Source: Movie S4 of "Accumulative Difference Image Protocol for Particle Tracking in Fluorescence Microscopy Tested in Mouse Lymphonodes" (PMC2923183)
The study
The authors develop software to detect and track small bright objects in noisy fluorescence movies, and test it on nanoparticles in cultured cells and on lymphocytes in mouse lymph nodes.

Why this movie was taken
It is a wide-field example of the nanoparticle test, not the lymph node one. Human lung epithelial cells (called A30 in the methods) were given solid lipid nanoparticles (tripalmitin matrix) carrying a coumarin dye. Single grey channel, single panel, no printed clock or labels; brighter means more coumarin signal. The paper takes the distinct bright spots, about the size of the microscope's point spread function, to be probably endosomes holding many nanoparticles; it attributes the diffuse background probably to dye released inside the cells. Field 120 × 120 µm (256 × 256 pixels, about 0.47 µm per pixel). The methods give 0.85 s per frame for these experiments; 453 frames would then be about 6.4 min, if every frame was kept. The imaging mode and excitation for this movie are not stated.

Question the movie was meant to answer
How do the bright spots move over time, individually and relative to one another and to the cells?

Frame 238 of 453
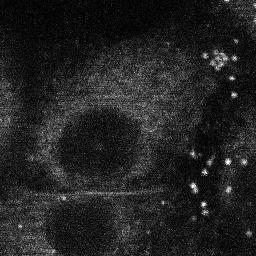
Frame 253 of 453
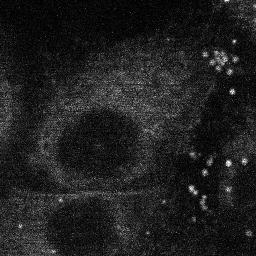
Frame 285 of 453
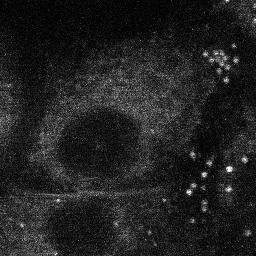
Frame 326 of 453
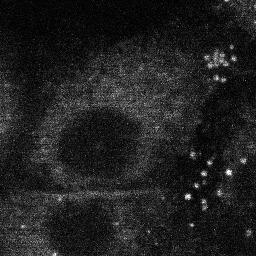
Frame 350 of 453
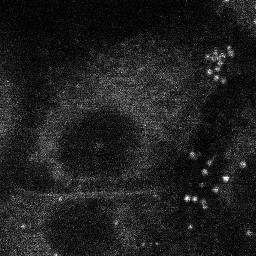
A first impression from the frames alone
One faint vesicle creeps the same way for about three minutes, and a second faint one later follows its route. The faint vesicle left behind at about frame 238 looks parked, but across the sheets it moves almost monotonically away from the group to the end. I estimate about 6 µm in 180 s, near 0.03 µm/s at the nominal scale and timing, without the bursts seen elsewhere. The notes do not describe this. From about frame 401 to 452 another faint vesicle moves through nearly the same place toward it. In other cells actin flows move at tens of nm/s, so slow cortical or cytoplasmic carriage is possible; the shared path could also be a track or a narrow passage. The cause is inference.

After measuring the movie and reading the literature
Slow creep of a vesicle, real but ordinary
One faint dye-filled vesicle creeps in one direction for at least three minutes, but it slows and nearly stops on the way, the second faint vesicle moves in jumps beside its path and does not retrace it, and the paper already mentions slow directional motion of such spots.

One of the two faint spots behaves as described and the other does not. The first vesicle, below the lower group, creeps 12.5 pixels down and left between frames 240 and 452. Fits follow it in every frame, its mean squared displacement rises with exponent 1.72, and a random walk with its own short-time mobility would go so far with probability 0.0015 or less, before allowing for its choice among about 50 long tracks. The cells move slightly the opposite way, and a stationary spot stays put, so drift is excluded.

The second faint vesicle speaks against the shared-route reading. It backtracks, crosses close to the old path once at frame 425, jumps at about thirteen times the first vesicle's mean speed, then runs 2 to 2.6 pixels beside the old path. With one follower, a common track can be neither shown nor excluded.

Two other details change. The first vesicle was not left behind at frame 238: the same line leads back to about frame 75, with two stretches where a neighbour hides it. It is also not steady, and nearly stops from frame 345 to 410.

A brighter vesicle, L, creeps the same way. I first took this as shared carriage and then tested it against all 28 pairs of eight spots. The pair has the strongest linear-detrended correlation in y (0.95), but after removing curved trends it is ordinary (0.54 and 0.43), there is none in x, and L slows much less than the faint vesicle. Background patches show no matching flow, in an insensitive test. I therefore put individual slow active transport first (about 45%) and shared carriage second (about 35%). The cause is untested: nothing in the movie labels or perturbs the cytoskeleton.

Absolute speed is uncertain. Printed sizes for this recording imply 0.18 to 0.47 µm per pixel. The nominal 0.033 µm/s would come with a 40 µm nucleus, so about 0.015 µm/s is more plausible.

The source paper says that interactions seem to cause directional motion at long times and plots one such track from another spot of the same recording, while pooling short steps as Brownian. The supplement pages viewed show only the upper group. Slow directed motion of internalised particles is established elsewhere, for example 0.06 µm/s for a virus in the actin-rich periphery. Three of the four other movies opened are crops of this recording; the fourth, S5, has one suggestive spot. What is left as new is one individual track: real, but ordinary.

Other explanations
1. Shared local carriage of A and L by a moving meshwork or cell-edge rearrangement. About 35%. For: both superdiffusive, same direction; y-velocities correlate 0.88-0.90 (n = 14 bins; 0.68 after linear detrending), and linear-detrended y positions correlate 0.95, the highest of 28 pairs. Against: once curved trends are removed A-L is not exceptional (y 0.54 at order 2 and 0.43 at order 3, equalled or exceeded by other distant pairs; phase-surrogate p 0.013 and 0.034, not corrected for choosing L); x shows no correlation (-0.05 to -0.13); in frames 345-410 A slows sixfold but L by less than half (0.095 to 0.054 px/frame); near frames 410-420 A advances while L steps back, although L is then close to another spot; background patches beside them show 0-1 px per 40 frames (insensitive). 
2. Shared track or passage used by A then B. About 12%. For: one close crossing at frame 425, then parallel courses. Against: 2-2.6 px offset and different kinds of motion; one follower. 
3. Random walk for A: about 5%. A check against; selection from about 50 tracks weakens the p value. 
4. Cell or stage drift: under 3%. 
5. Identity swap: excluded for A in frames 240-452; open for A before 190 and for B before 405.

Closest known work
Nearest: PMC2923183 (source, opened): the same phenomenon, long-time directional motion of nanoparticle spots in the same recording, stated and plotted for another spot. Left as new: only the individual track of A, its speed and pause.
PMC6256031 (opened, passages): single reovirus particles, slow directed motion 0.06 ± 0.04 µm/s in the actin-rich periphery, 0.23 ± 0.13 µm/s inside, with inhibitors. Same: slow directed transport. Differs: cargo, cell, 2-5 times faster than A depending on scale.
PMC5249096 (opened, passages): nanoparticle tracks split into motion types; directed segments 0.511 µm/s (V79) and 0.119 µm/s in another data set. Same kind, faster.
PMC6125338 (opened, passages): vesicles in fibroblasts, myosin-II changes their mobility; fast sub-second runs.
PMC3447934 (opened, passages): quantum-dot endosomes in A549 cells, directed phases separated by pauses.
PMC9845747 (opened, abstract passage only): review of stop-and-go endosome motion on microtubules.
PMC5688094 (search abstract only): advection and active diffusion in fly oocytes.

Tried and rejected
Drift (rejected). Random walk for A (disfavoured). Constant speed (rejected). Separation at frame 238 (rejected). Retracing of the path by B (not supported). Co-carriage of A and L as the leading explanation (my earlier view; lowered after the all-pairs comparison). Bulk background flow (not seen, insensitive test). My earlier statement that a lymphocyte movie had been opened was wrong: file s012 is Movie S10, a crop of this recording. A simple peak tracker jumped to brighter neighbours and was replaced by Gaussian fits. A fit to a dim spot at (204,202) failed in 52 of 122 frames and was excluded. A check failed with an argument error.

